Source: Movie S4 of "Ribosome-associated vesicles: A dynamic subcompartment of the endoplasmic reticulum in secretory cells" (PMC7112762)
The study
The authors combine live-cell light microscopy with cryo-electron microscopy to examine how the endoplasmic reticulum (ER) is organised and behaves in secretory cells, including an insulin-secreting cell line and neurons.

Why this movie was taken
It extends the live ER imaging from the insulin-secreting cells to neurons, whose thin processes make small structures easier to see. Cultured primary cortical neurons from embryonic day 18 rats were transfected at 7 days in vitro and imaged about 14 h later at 37°C, with no drug treatment mentioned. Bright signal is mNeon-KDEL, a green fluorescent protein targeted to and retained in the ER lumen, shown in greyscale. Single panel; according to the text, dendrites are imaged. High-speed wide-field 3D stacks (15 planes, 0.3 µm apart, 0.8 s per stack) are projected into one image per time point. The printed clock runs from 0:00:00 to 0:06:08, read as h:mm:ss, so about 1 s per distinct frame. Scale bar 10 µm. The individual caption was not available; identification rests on the text and frames.

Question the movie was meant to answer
How is the ER marker distributed along the dendrites, and does that distribution change over time?

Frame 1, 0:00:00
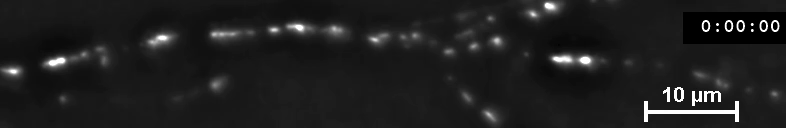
These cortical neurons make secreted and membrane proteins in an ER that, by photobleaching in resting hippocampal neurons, is one continuous lumen through soma and dendrites [PMC2668765], more complex at branch points [PMC6362286]. It folds proteins, makes lipids and stores calcium far from the soma. mNeon-KDEL reports the lumen of this compartment: KDEL receptors return escaped protein from the Golgi, and in a connected lumen the free protein should diffuse and spread within seconds to minutes. The experiment asks whether the dendritic ER really holds its contents that way, and whether the arrangement changes.

At the start, the lumenal marker is far from evenly spread. The dendrites carry it in round puncta and short rods, from under 1 µm to a few µm long, strung in single file along each process and following the branches where they diverge. Stretches of several µm between them are dim or apparently empty, and an intense cluster past the branch region is isolated from its neighbours. The ER may therefore be broken into separate carriers, or swollen regions may be linked by tubules too thin to hold detectable marker; glutamate can fragment dendritic ER reversibly [PMC2668765], and stress or overexpression could also contribute. One frame cannot distinguish these. No soma is identifiable, so here proximal and distal mean only toward and away from the branch region.

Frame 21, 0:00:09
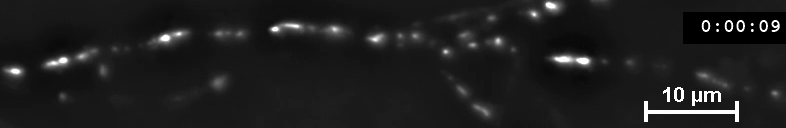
The dendritic ER is redistributing its lumenal contents in discrete parcels over seconds, while much of it stays put. In the main dendrite, one mNeon-KDEL-rich rod first draws into a compact, brighter body, then stretches toward its neighbour and by about 5 s separates into two. One piece travels on and reaches the neighbouring bright element by 9 s, covering a few µm at a few tenths of a µm per second; the other stays behind, dimmer. A smaller punctum moves away from the far side of that neighbour in the same direction, while the intense pair past the branch hardly shifts.

Free diffusion should blur and spread the marker, so this compact, directed movement probably reflects motors pulling ER along microtubules. It favours mobile ER carriers, but a swelling sliding along an unresolvably thin tubule could look the same. Contact with the neighbour does not yet prove fusion: the two may merely abut below the resolution limit.

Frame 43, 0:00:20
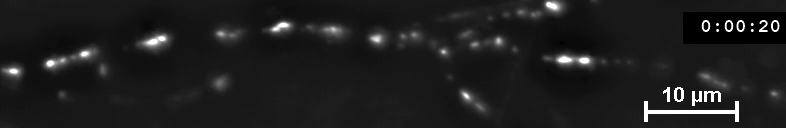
The dendritic ER is now joining and dividing its lumenal contents within clusters while small parcels leave for the next cluster, all toward the far end. In the main dendrite, two mNeon-KDEL bodies about 1.5 µm apart draw into one compact body by 11 s. A smaller body then emerges on the side away from the branch region, and between 18 and 20 s it becomes larger and brighter while its partner shrinks. This reciprocal change suggests that lumenal marker, or membrane carrying it, passed between the two, probably through a short connection that opens intermittently or is too narrow to see. Overlapping carriers sliding past one another could look similar.

Farther out, a faint punctum crosses the dim gap to the second cluster, moving about 2 µm from 13 s and meeting it by 20 s; a still fainter one leaves the midway cluster at 13 s and joins the next rod. So the gaps are already being crossed, though by little marker.

In the lower branch two separate bodies become one rod by 11 s, then brighten toward its proximal end. The intense pair past the branch stays distinct. Exchange therefore appears substantial within clusters and slight between them, although this does not show that the ER is physically severed.

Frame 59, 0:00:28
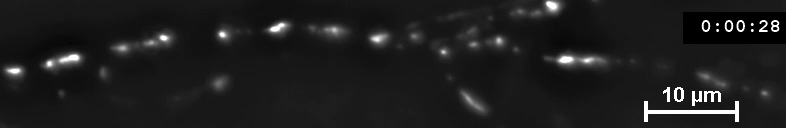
The dendritic ER is compacting its lumenal contents in some clusters while drawing them out in others. In the cluster second-nearest the far end of the main dendrite, the mNeon-KDEL body on its branch-facing end slides about 1.4 µm toward its partner between 23 and 28 s and brightens, while the opposite end barely moves. The next cluster toward the branch does the reverse: from 21 s its compact body breaks up and a dim extension reaches away from the branch, gathering into a separate punctum by 27 to 28 s. A likely cause is motors pulling one end while the other stays held, with lumenal contents flowing into the extension.

Past the branch, the previously stable intense pair changes too, its distal member dimming and spreading into a short tail from about 27 s. The lower-branch rod also evens out, as expected if its parts share a lumen. Dim gaps still separate the main clusters, so these changes redistribute marker locally and do not show whether unseen tubules link them.

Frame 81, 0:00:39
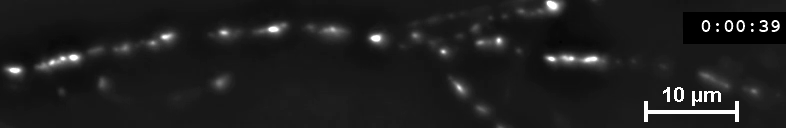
The dendritic ER is dividing its lumenal contents into smaller bodies and, in one place, spreading them into a formerly dim gap. The lower-branch rod, whose parts had seemed to share a lumen, thins at its middle from about 33 s and separates by 37 s. Its proximal piece moves roughly 2 µm toward the branch and compacts into a brighter body by 39 s, leaving a dimmer remnant behind. Motor pulling followed by neck constriction or fission is likely, though a thin tether could survive undetected.

Past the branch, the bright member of the formerly stable pair extends toward the branch and resolves into two bodies from 33 s, making three beads. It dims as the new bead brightens, consistent with sharing its marker.

Toward the far end of the main dendrite, the second cluster lengthens into beads while the third sends faint marker toward it, nearly bridging a gap of over 3 µm. Such gaps are therefore passable, whether through a thin tubule or by mobile carriers; others persist.

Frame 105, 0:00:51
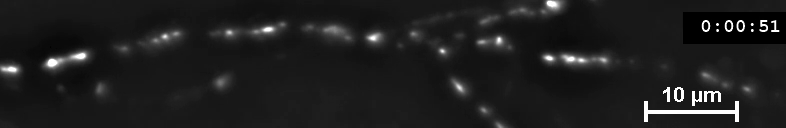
The dendritic ER is delivering lumenal contents across two gaps of the main dendrite, both toward its far end. The faint extension from the third cluster travels on and joins the second by about 43 to 44 s, followed by a smaller bead by about 48 s. The gap of over 2 µm is dark again by 47 s because its marker has moved on, not simply faded. The second cluster brightens meanwhile and, at its far end, sends a faint tip that bridges to the outermost cluster at 42 to 44 s; mNeon-KDEL there rises by about a fifth. A parcel crossing and a briefly filled tubule would both look like this.

The second cluster then resolves into two intense bodies joined by a visible bridge that persists to 51 s, so here the swellings are probably linked by a narrower tubule, although closely apposed bodies could blur together.

Nearest the branch, a small punctum leaves the compact body at 45 s, crosses about 2 µm and stops at the edge of the adjoining cluster by 48 s. Past the branch, the row's distal bead divides into two dimmer ones.

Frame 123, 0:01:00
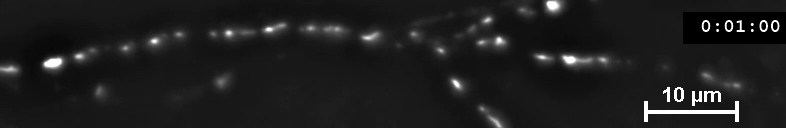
The dendritic ER is passing lumenal contents between bodies within a cluster and sending parcels along the main dendrite toward its far end. The punctum that had stopped beside the cluster nearest the branch sets off again at about 52 s and runs straight through that cluster to its far side, some 4 µm by 1:00, at roughly 0.45 µm/s. It passes stationary beads without being absorbed, so a moving carrier or a tubule sliding alongside fits better than flow through one shared lumen. The midway rod likewise releases a bead at 51 to 52 s, which reaches the fourth cluster by about 57 s.

In the second cluster from the far end, the far body brightens from 51 to 57 s while its bridged partner dims and thins. This reciprocal change suggests that mNeon-KDEL flowed through the bridge, supporting a real lumenal link. By 59 s the bridge is gone or too thin to see, and the partner's remains move branchward as small beads.

In the upper branch, marker shifts proximally as a parcel by 57 to 59 s rather than evening out. Elsewhere, beads past the branch coalesce, and the lower branch's distal bodies form a rod.

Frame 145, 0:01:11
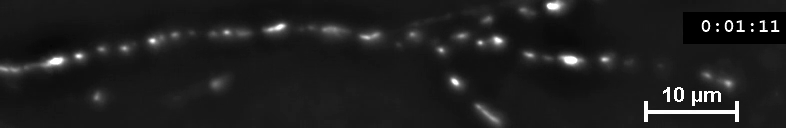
The dendritic ER is extending lumenal contents across formerly dim gaps in the main dendrite, again toward its far end. The brightest body, which had filled from its partner, stretches from about 1:05. By 1:09 a small mNeon-KDEL bead leads a tapering tail from it, and by 1:11 a faint thread reaches the outermost cluster across roughly 2.5 µm. The bead moves about 0.5 µm/s while the source body shrinks. A motor pulling out a tubule that marker then fills is likely, as motor-driven sliding is the main form of ER tubule movement in cultured cells [PMC7090928], though marker entering an existing, previously empty tubule would look similar. The visible thread favours a tubular link over a detached carrier, but does not prove fusion.

The parcel that had run through the adjoining cluster crosses the next gap at 1:02 to 1:04 and joins the midway rod, whose branch-facing end then brightens: delivery after a run of about 7 µm. Between the third and fourth clusters, another bead emerges at about 1:07 and crosses much of the gap by 1:11, without a visible thread.

Past the branch, the bridge between the bright body and its distal bead fades by about 1:05 to 1:07: lumenal links appear in one place as they narrow or break in another.

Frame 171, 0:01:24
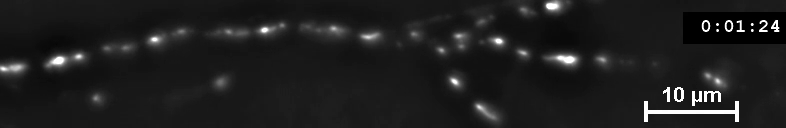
The dendritic ER is shifting lumenal contents along a segment whose own limits barely move. Midway along the main dendrite, the rod's mNeon-KDEL is brightest at its branch-facing end at 1:11, where a parcel had just arrived, evens out along the rod by 1:15, and concentrates at the opposite end by 1:19. The peak travels about 1.6 µm in 8 s, leaving a dim bead near its starting point, still joined by a faint bridge at 1:24. This fits marker flowing through a tubule that stays in place, perhaps as local widening and narrowing shift along it. Membrane sliding with its contents remains possible. The bead that was crossing from the fourth cluster merges with the third by 1:18, completing another step in the same direction.

At the far end, the thread fades by 1:17 and reopens a gap, while the outermost cluster ends brighter, especially branchward. That suggests delivery rather than simple withdrawal, and strengthens the case that the contact opened the two lumens to each other.

Past the branch, the compact bright body extends branchward by 1:24 toward a faint bead left in that gap since before 1:11, as though refilling a narrow stretch.

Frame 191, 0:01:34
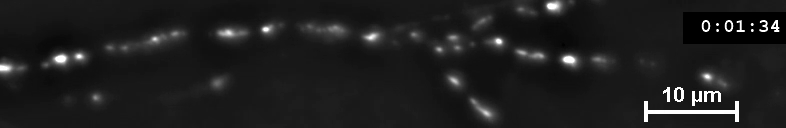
The dendritic ER is handing lumenal contents from one body to the next, this time with most steps visible. Past the branch, mNeon-KDEL runs to the tip of the bright body's branchward extension by 1:25, and by 1:27 the tip is a separate bead about 2.7 µm away, with little visible between. The bead tightens, then between 1:29 and 1:31 dims as signal bridges it to its branchward neighbour. The joined rod lasts to 1:34. Filling, neck narrowing and then fusion or reopening of a thin link would explain this; little bead travel after 1:27 favours flow over carrier transport.

The midway rod continues the shift described earlier: its marker evens out at 1:27, then gathers into a second body farther from the branch. That body's peak moves another 1.5 µm or so by 1:34, while the original peak remains as a smaller bead.

In the third cluster from the far end, the main body dims and its beads merge into a nearly continuous chain. Narrow stretches evidently can refill, though the larger gaps beside this cluster persist.

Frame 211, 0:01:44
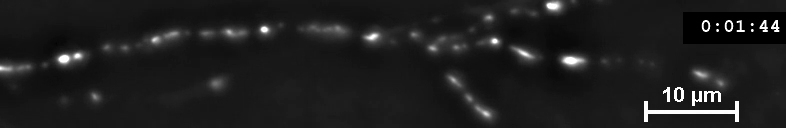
The dendritic ER is collecting its lumenal contents into single bodies in some places and refilling narrow stretches in others. Past the branch, the two parts of the joined rod draw into one body by 1:37. Its mNeon-KDEL becomes compact and bright by 1:39 to 1:41, then spreads along a thinner rod by 1:44. This reversible pooling makes a shared lumen more likely than mere contact. Next along, the bright body's distal neighbour splits by 1:37 into a row of small beads. The nearest joins the bright body by 1:43 and the rest persist, as if a swelling emptied unevenly along a thin tubule.

In the lower branch, the distal body extends branchward from 1:37, and a beaded chain fills the former gap by 1:41. In the main dendrite, the midway body spreads about 2 µm toward the far end between 1:39 and 1:43, narrowing the gap to the third cluster. At the far end, a small bead beside the second cluster sends a piece across to the edge of the outermost one between 1:41 and 1:44, at about 0.5 µm/s, leaving a dim remnant. Even gaps between clusters can thus admit marker, as moving parcels or through local tubule widening.

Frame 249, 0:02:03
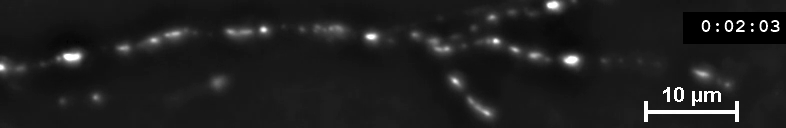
The dendritic ER is now passing lumenal contents across the gap that had been narrowing between the midway and third clusters. The midway cluster's leading piece detaches, travels about 1.3 µm toward the far end by 1:47 (roughly 0.4 µm/s, compatible with motor pulling), and merges with the third cluster by 1:51, leaving a nearly dark gap of about 2 µm behind. The enlarged rod compacts into one intense body by 1:57, then dims and lengthens as its distal neighbour brightens by 2:00. This onward transfer favours opening into a shared lumen over simple abutment. The compact parcel with little visible behind it resembles a carrier, but a swelling running along an unseen tubule remains possible.

The second cluster's pair fuses into a single body by 2:03. Past the branch, the pooled rod divides into two again from 1:53, so pooling there is reversible. The faint distal beads hold their positions throughout, probably as anchored swellings on a thin tubule.

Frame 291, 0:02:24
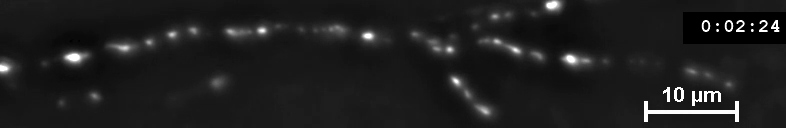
The dendritic ER is pooling lumenal contents in one body of the third cluster, then redistributing them. The cluster's middle body spreads toward its far-end neighbour by 2:07 and joins it by 2:10, leaving a dim bead near its old place. The joined body peaks in mNeon-KDEL at about 2:13 to 2:17. It then dims as the bead brightens in place by 2:21, and it extends nearly 2 µm toward the second cluster by 2:24. Refilling of a residual bead fits marker returning through a narrow tubule better than passing carriers, though the link is not resolved. Nearer the branch, a faint parcel leaves the sixth cluster at about 2:09 and stops just short of the midway body by 2:16, again moving toward the far end.

Past the branch, the bright body sends marker distally from 2:13, ending as a bead beside it. In the faint row beyond, the nearest bead persists while the next fades from view, so these positions are not all fixed. In the lower branch, the middle bead separates from the distal body and shifts toward the proximal one, as if a swelling were sliding along the chain that fills the gap.

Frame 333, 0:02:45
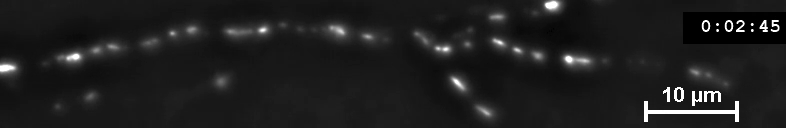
The dendritic ER is sending lumenal contents out of one body toward the far end while a neighbour extends toward that body. The second cluster's fused body puts out an extension by 2:31, and a bead is distinct by 2:35. The bead moves at roughly 0.3 µm/s, breaking into faint pieces by 2:41. By 2:45 most of the faint mNeon-KDEL is gone, the source is smaller and the outermost cluster is brighter and longer: again, probable delivery.

On the source's branchward side, the third cluster extends a faint thread that reaches a dim bead by 2:38. The bead brightens by 2:41, then the thread fades, leaving two bodies about 1.7 µm apart. Filling through a visible thread supports a tubular link that empties or breaks afterward.

Nearest the branch, the bright body spreads along the adjoining beads from 2:35, and the peak re-forms about 3 µm farther from the branch by 2:41. A dim bead remains near the start, favouring flow over wholesale carrier transport. The midway cluster hardly changes, so activity remains local.

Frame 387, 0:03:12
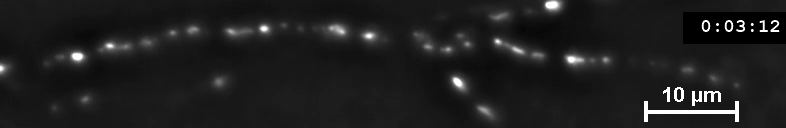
The dendritic ER is delivering lumenal contents across the gap between the branch region and the main dendrite, where marker rarely crossed before. The branch-region cluster extends by 2:59, and a separate mNeon-KDEL bead lies in the gap at 3:03. It is still about 2 µm from the nearest main-dendrite body at 3:07, meets it by 3:11, and by 3:12 the two read as one brighter body while the source has dimmed. The steady advance of about 0.4 µm/s, with no thread visible behind, suits motor-driven transport of a carrier, though a swelling running along an unseen tubule would look the same.

Toward the far end, faint beads on the second cluster's branchward side pool into one intense body by 2:59, leaving a dark gap beside it. That body then dims as a tail spreads toward the third cluster: filling, emptying and refilling along one stretch.

The outermost body pulls back out of view, so its dimming cannot be read as lost marker. The midway rod again barely changes.

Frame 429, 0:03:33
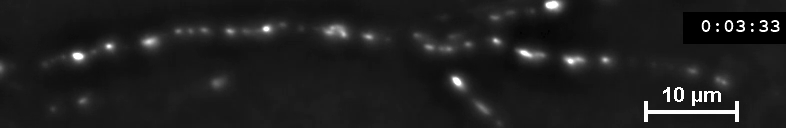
The dendritic ER is passing on the lumenal contents it just received, while a contact elsewhere shows little exchange. In the main dendrite, the body that took delivery dims by 3:19 as mNeon-KDEL appears between it and the next body toward the far end. That body brightens on its near side by 3:23, then spreads into a small curved chain. Stepwise relay through a narrow lumenal link would explain this, though a small carrier crossing the gap remains possible.

Past the branch, a rod loses its visible bridge to its branchward bead, compacts by 3:19, stretches until it touches its dim distal neighbour at 3:23, then compacts again about 0.8 µm farther from the branch by 3:33. The neighbour hardly brightens, so contact alone need not equalise lumens: the two may merely abut, or a tight neck may limit flow.

Toward the far end, the tail from the second cluster separates into a bead and a brighter rod, while a third-cluster body spreads into three beads.

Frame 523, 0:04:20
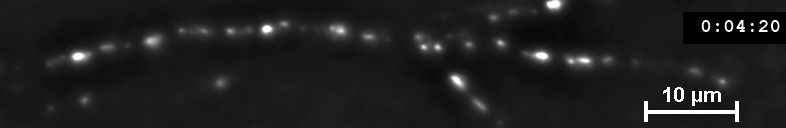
The dendritic ER is moving lumenal contents away from the branch along two successive stretches past it. The bright rod and the dim neighbour it had only touched at 3:23 now read as one body from about 3:37, and the mNeon-KDEL peak creeps from the branchward end to the neighbour's position by 4:05: about 1.6 µm at some 0.05 µm/s, leaving a dim bead still faintly bridged at 4:20. So that contact did end in apparent transfer, after a delay. The next body compacts, then spreads into a chain by 4:05 and pools about 1.7 µm farther on by 4:20. Flow through a persisting tubule, perhaps from local widening and narrowing, would explain both; the slow, even creep of the first could equally be a swelling sliding with its membrane.

In the main dendrite, the curved chain extends toward the far end by 3:41 and releases a bead by 3:49. The bead pauses, then creeps closer to the bright midway body without merging by 4:20. Its stop-and-go travel could reflect intermittent motor pulling. The lower branch barely changes, so redistribution remains local.

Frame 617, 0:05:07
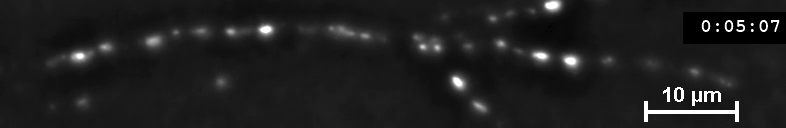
The dendritic ER is reversing one of its recent shifts. Past the branch, the body that had pooled distally by 4:20 spreads into a rod by 4:35, with a dim branchward bead still beside it. Between 4:43 and 4:51, mNeon-KDEL gathers into one intense body about 1.5 µm back, near that bead's position, and stays there to 5:07. Lumenal contents can evidently move both ways along this short stretch. Since marker in a connected lumen should even out, the bright body is probably a local swelling holding more lumenal volume, with motors or membrane tension shifting where it forms.

The main-dendrite bead that had stalled beside the midway body now joins it: the two form a rod by 4:35 to 4:43, then compact into one body by 4:51. Prolonged proximity can therefore end in apparent fusion. Nearest the branch, another body instead spreads into a dimmer chain. The larger gap before the branch region persists, so exchange remains local.

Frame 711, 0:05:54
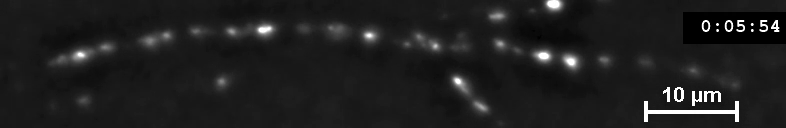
The dendritic ER is opening a lasting lumenal extension in the lower branch while re-pooling contents elsewhere. The branch's bright proximal body stays compact until 5:23, then from 5:31 shrinks and dims as mNeon-KDEL fills a tapering tail about 2 µm long, reaching toward its distal neighbour. The tail persists to 5:54 without evening out the two bodies. This fits a tubule that has widened or been pulled out and holds little lumen, with the swelling still keeping most of the marker; whether the tip opens into the neighbour is unresolved.

Nearest the branch in the main dendrite, the dim chain gathers at its branchward end into one bright body by 5:31, reversing its earlier spread. The branch-region pair closes from about 1.6 to 0.8 µm and parts again by 5:46, so close approach here does not end in stable fusion. A faint bead then appears in the gap toward the main dendrite by 5:54, perhaps the start of another crossing.

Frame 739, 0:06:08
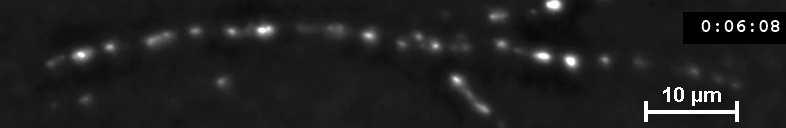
The dendritic ER is strengthening a lumenal link in the lower branch. The tail from the proximal body becomes a thin mNeon-KDEL thread spanning to its distal neighbour by about 5:59 and persisting to 6:08. The proximal body dims by roughly a tenth or more in the last seconds while the distal one gains slightly and stays clearly dimmer: consistent with marker filling a tubule that has opened or widened, but far from equalised, and fusion at its tip is below resolution.

Toward the far end of the main dendrite, the second cluster separates into a bright body flanked by dimmer beads, and the faint signal between the body and its branchward bead fades by 6:05. The branch-region bead lingers, then shifts about 0.5 µm toward the main dendrite by 6:08 without crossing.

The movie ends as it began, with marker beaded rather than even, but the ER now rearranges much less: along the main dendrite its distribution changes over 20 s by less than half as much as in the first minute, and the early bias of movement toward the far end is no longer detectable. Total signal falls little, so marker loss does not explain this; a change in motor activity, cell state or illumination stress might. The image also softens slightly, so faint parcels could be missed.

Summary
The dendritic ER holds its lumenal contents in beads and rods that divide, extend, pool and exchange, while parcels of marker run along the main dendrite, mostly toward its far end. A body split by about 0:05 and its piece joined the next cluster; a parcel left the body nearest the branch at 0:45, passed through an occupied cluster and joined the midway rod by 1:05, about 9 µm in all. From 1:11 to 2:03 marker was relayed from the midway rod through two further clusters, pooling at each. Parcels moved at about 0.3 to 0.5 µm/s, probably drawn by motors, and a thread reached the outermost cluster at 1:11. At 2:59 to 3:12 a parcel crossed in from the branch region. Elsewhere, bodies exchanged marker reciprocally (0:18 to 0:20; 0:51 to 0:57), and past the branch marker moved distally by 4:20, then back by 4:51. Movement declined: in the last two minutes the main dendrite changed less than half as much as in the first, without directional bias, although a lower-branch tail still grew from 5:31 into a thread. The ER probably combines local swellings, narrow tubules that fill and empty, and perhaps detached carriers.

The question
Clearly for distribution and change; only partly for the structure behind them. The marker is uneven, concentrated in beads and short rods with dim or apparently empty gaps, from 0:00 to 6:08. The arrangement changes within seconds: beads split, merge, travel, fill and empty, although the overall beaded pattern persists. Compare 0:51, 1:44 and 3:12 for changed clusters; 1:11 and 6:08 show threads, and 3:12 a completed gap crossing. Threads support lumenal links, but apparently empty gaps do not prove breaks. Light alone cannot separate detached carriers from swellings on very thin tubules. Resting hippocampal dendrites have a continuous lumen that glutamate fragments reversibly, and some otherwise normal-looking cultured neurons already show fragmented ER [PMC2668765]; without a membrane marker, photobleaching or other cells for comparison, the beading here may reflect cell state or overexpression.

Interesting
1. Parcels in the main dendrite move mainly toward the far end, and one passed stationary beads without being absorbed (0:52 to 1:05), before movement waned. Fairly sure of the bias and the decline; whether the far end lies away from the soma is unknown, and illumination stress could cause the decline. Test with a soma landmark, microtubule-polarity and motor inhibition, and varied light dose.

2. Lumenal peaks move along a rod while its outline stays (1:11 to 1:24), and can reverse (4:05 to 4:51). This could be flow driven by local widening and narrowing, though modelling suggests tubule pinching alone drives only weak flow [PMC11643642]. Tentative; sliding membrane could mimic it. Test with two-colour lumen and membrane markers, and local photoactivation.

3. Contact and merging are separated in time: a rod touched its neighbour at 3:23 without evident transfer but had merged with it by about 3:37, and a bead stalled beside the midway body from about 4:20 joined it by 4:35 to 4:51. Fusion or neck opening might be the limiting step. Fairly sure of the delay, unsure of its cause, because abutment is unresolved. Test with photoactivated lumen marker, atlastin depletion, and correlative cryo-electron tomography.

